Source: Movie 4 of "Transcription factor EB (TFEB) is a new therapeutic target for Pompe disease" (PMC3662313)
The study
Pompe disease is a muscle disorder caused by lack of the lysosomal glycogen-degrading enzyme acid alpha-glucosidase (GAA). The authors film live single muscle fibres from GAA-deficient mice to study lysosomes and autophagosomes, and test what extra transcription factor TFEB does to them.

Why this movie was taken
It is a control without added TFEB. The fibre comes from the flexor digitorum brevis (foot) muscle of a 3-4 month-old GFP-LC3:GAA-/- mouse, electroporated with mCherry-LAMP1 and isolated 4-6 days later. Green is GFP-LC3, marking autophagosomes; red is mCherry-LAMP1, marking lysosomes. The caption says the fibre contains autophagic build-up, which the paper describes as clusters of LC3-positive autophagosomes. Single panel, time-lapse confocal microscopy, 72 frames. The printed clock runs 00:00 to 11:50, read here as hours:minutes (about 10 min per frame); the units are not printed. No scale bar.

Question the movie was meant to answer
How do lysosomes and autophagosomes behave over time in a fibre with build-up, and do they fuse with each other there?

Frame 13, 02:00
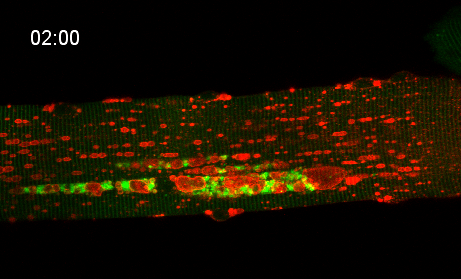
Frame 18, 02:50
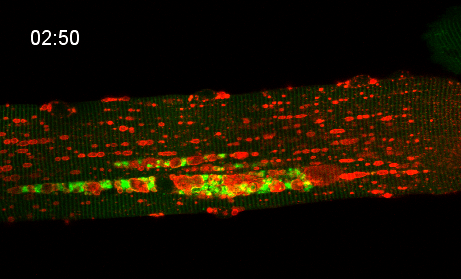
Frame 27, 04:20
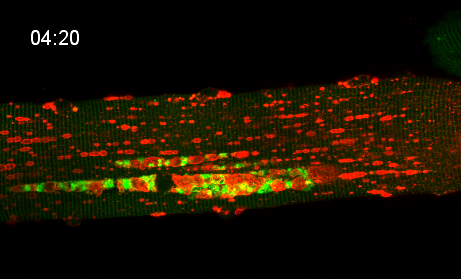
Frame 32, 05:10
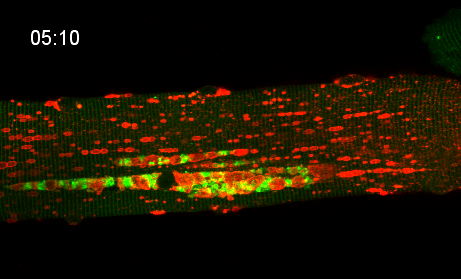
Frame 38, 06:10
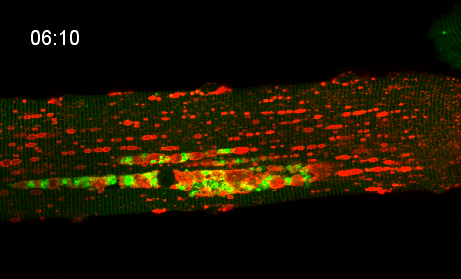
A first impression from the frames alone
LC3 may be spreading onto the membranes of existing swollen lysosomes rather than arriving by autophagosome fusion. Seen: lysosomes that are mainly LAMP1-positive early become covered by or mixed with GFP-LC3 over hours, without a visible vesicle being engulfed and without later GFP loss. Late in the movie part of the giant lysosome's collar-side border looks dual-labelled. Known: damaged or osmotically stressed lysosomes can have LC3 attached directly to their single limiting membrane (CASM), and ruptured lysosomes can be enclosed by lysophagy. LC3 on the cytosolic face would not be quenched by acid. Inference: glycogen-swollen lysosomes are plausible targets, which would explain rising overlap without clearance. Close packing of vesicles remains the simpler alternative.

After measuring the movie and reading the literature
Autophagy marker slowly overlaps lysosomes in diseased muscle
In one filmed Pompe-disease muscle fibre an autophagy marker slowly comes to overlap swollen lysosomes, but most of the change in the dense cluster happens while the focus shifts, and the smaller rise that remains cannot be told apart from small autophagy vesicles docking or fusing.

What cannot be tested comes first: this movie has no z-stack, does not resolve one membrane from two, and has no CASM-defective or galectin condition. The mechanism the first reader proposed is therefore untested, and the membrane pattern it predicts is not seen.

The appearance is partly real. The lysosome beside the dark compartment goes from almost free of LC3 to clearly green, 40 to 98 grey levels by frame 37, then stays flat. During those frames the optical section moves: the red image loses resemblance to frame 1 and plateaus in step with the greening (r=-0.97), the giant lysosome loses its rim, and sarcomere stripes appear across it. Among core lysosomes selected by red alone, 4 of 6 recognisable ones rose over this interval, and traced backwards 12 of 14 were lower at frame 1. Most of this is confounded with focus.

One test went against a pure artefact. In the stable window, frames 37 to 68, recognisable core lysosomes still rose from 69.6 to 80.6 at constant red: 10 of 22 up, 3 down, 9 flat; reversed in time, 8 of 21 were lower and 5 higher. I narrowed my claim accordingly.

Nothing shows a growing LC3 coat. Inside the named lysosome the labels become anti-correlated, fine-scale correlation over the core stays at or below 0.1 without a peak at zero shift, and rim green is patchy and strongest towards LC3 vesicles.

Outside the core, the dispersed lysosomes (143-169 per frame) also gain LC3: median excess 0.1 to 8.6, positive in 53% then 96%. Only 22 of 139 could be followed to frame 37 or later; 16 gained, none lost, and 11 of the 16 rose without a dominant step. Gradual gain mildly favours direct attachment, but many small docking vesicles at ten-minute intervals would look alike. The rise repeats in Movies 2, 5 and 6, not clearly in Movie 7.

The paper already describes LC3 surges provoked by imaging and reads LAMP1/LC3 overlap as fusion, while calling fusion in this build-up rare or non-existent. Its figs 2, 4, 5, 8 and S8B show LC3 rings, mostly LC3-free lysosomes, autolysosomes, flanking autophagosomes and close proximity, but no time course. Direct LC3 attachment is known in damaged cultured cells; one osmotic study saw LC3 only after rupture. What remains is a weak rise in one fibre, of unknown mechanism.

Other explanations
Direct LC3 attachment (CASM): for - dispersed population shifts at its 10th percentile too (-3.4->+1.9), gain mostly gradual (11 of 16), residual directional rise in the core (10 of 22 up, 3 down), fig 2 LC3 rings round unlabelled dark vacuoles, rim-enriched LC3 in 13 of 26 hollow objects in Movie 7, with TFEB (objects pooled over time points, so not 26 different lysosomes). Against - no developing ring in Movie 4, R-G anti-correlation in the named lysosome, patchy rim facing LC3 vesicles, no zero-shift peak. About 8% for the core, 20% as a contributor to the dispersed rise.
Lysophagy: no LC3 shell seen, no galectin marker; about 4%.
Fusion without acid quenching of GFP: lumen green would fit; not separable; about 15% in the core.
Bleed-through or gain: sequential colour tracks and green rising at fixed unsaturated red exclude fixed bleed; slow gain change not fully excluded since myofibril green rose too, but it flattens by frame 36 while lysosome excess continues; about 5%.
Random mixing/regression to the mean: LC3-poor objects chosen at frame 37 rose 18.1->37.2 (13 of 18), while LC3-rich pixels fell 148->103. Part of this is selection; red-only selection and time reversal leave the smaller directional rise above.

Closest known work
Nearest opened: PMC3662313 (source, passages): same fibres, LAMP1/LC3 overlap in imaging-induced surges, attributed to fusion. Left as new: only a weak rise in one fibre with build-up, mechanism unknown.
PMC10561555 (opened, passages): direct LC3 conjugation to LAMP1 membranes within about 20 min of LLOMe, with ATG13-KO cells; cultured cells, defined damage, genetics.
PMC12128658 (opened, passages): after chloroquine swelling LC3 is absent from swollen lysosomes and appears after rupture, in ATG16L1-/- cells; so swelling alone was not enough for that route.
Abstracts only: PMC10481663 and PMC7605537, PMC11361636, PMC3691834.
Six searches returned no CASM study of Pompe muscle; this is limited to titles and abstracts.

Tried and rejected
Whole-box Pearson 0.47->0.67: envelope overlap. Dark-compartment area as plane proxy: uninformative. First rim/lumen test in Movies 2, 5, 6, 7 and upper percentiles in a check were contaminated by the printed clock; redone in a check, leaving 4, 0, 1 and 26 hollow objects. Movie 4 hollow dispersed objects: 4, rim 30.6, lumen 25.7, outside 28.9; not usable. LC3-poor selection biased; replaced by red-only and reversed selection. My first verdict of a pure artefact in the core was narrowed because of that test. Tracking lost 117 of 139 lysosomes before frame 37. Late core red saturation 11-13%. In-plane drift up to about 10 px registered; no repeated frames. Movies 1, 3, 8 not opened (GFP is on TFEB).

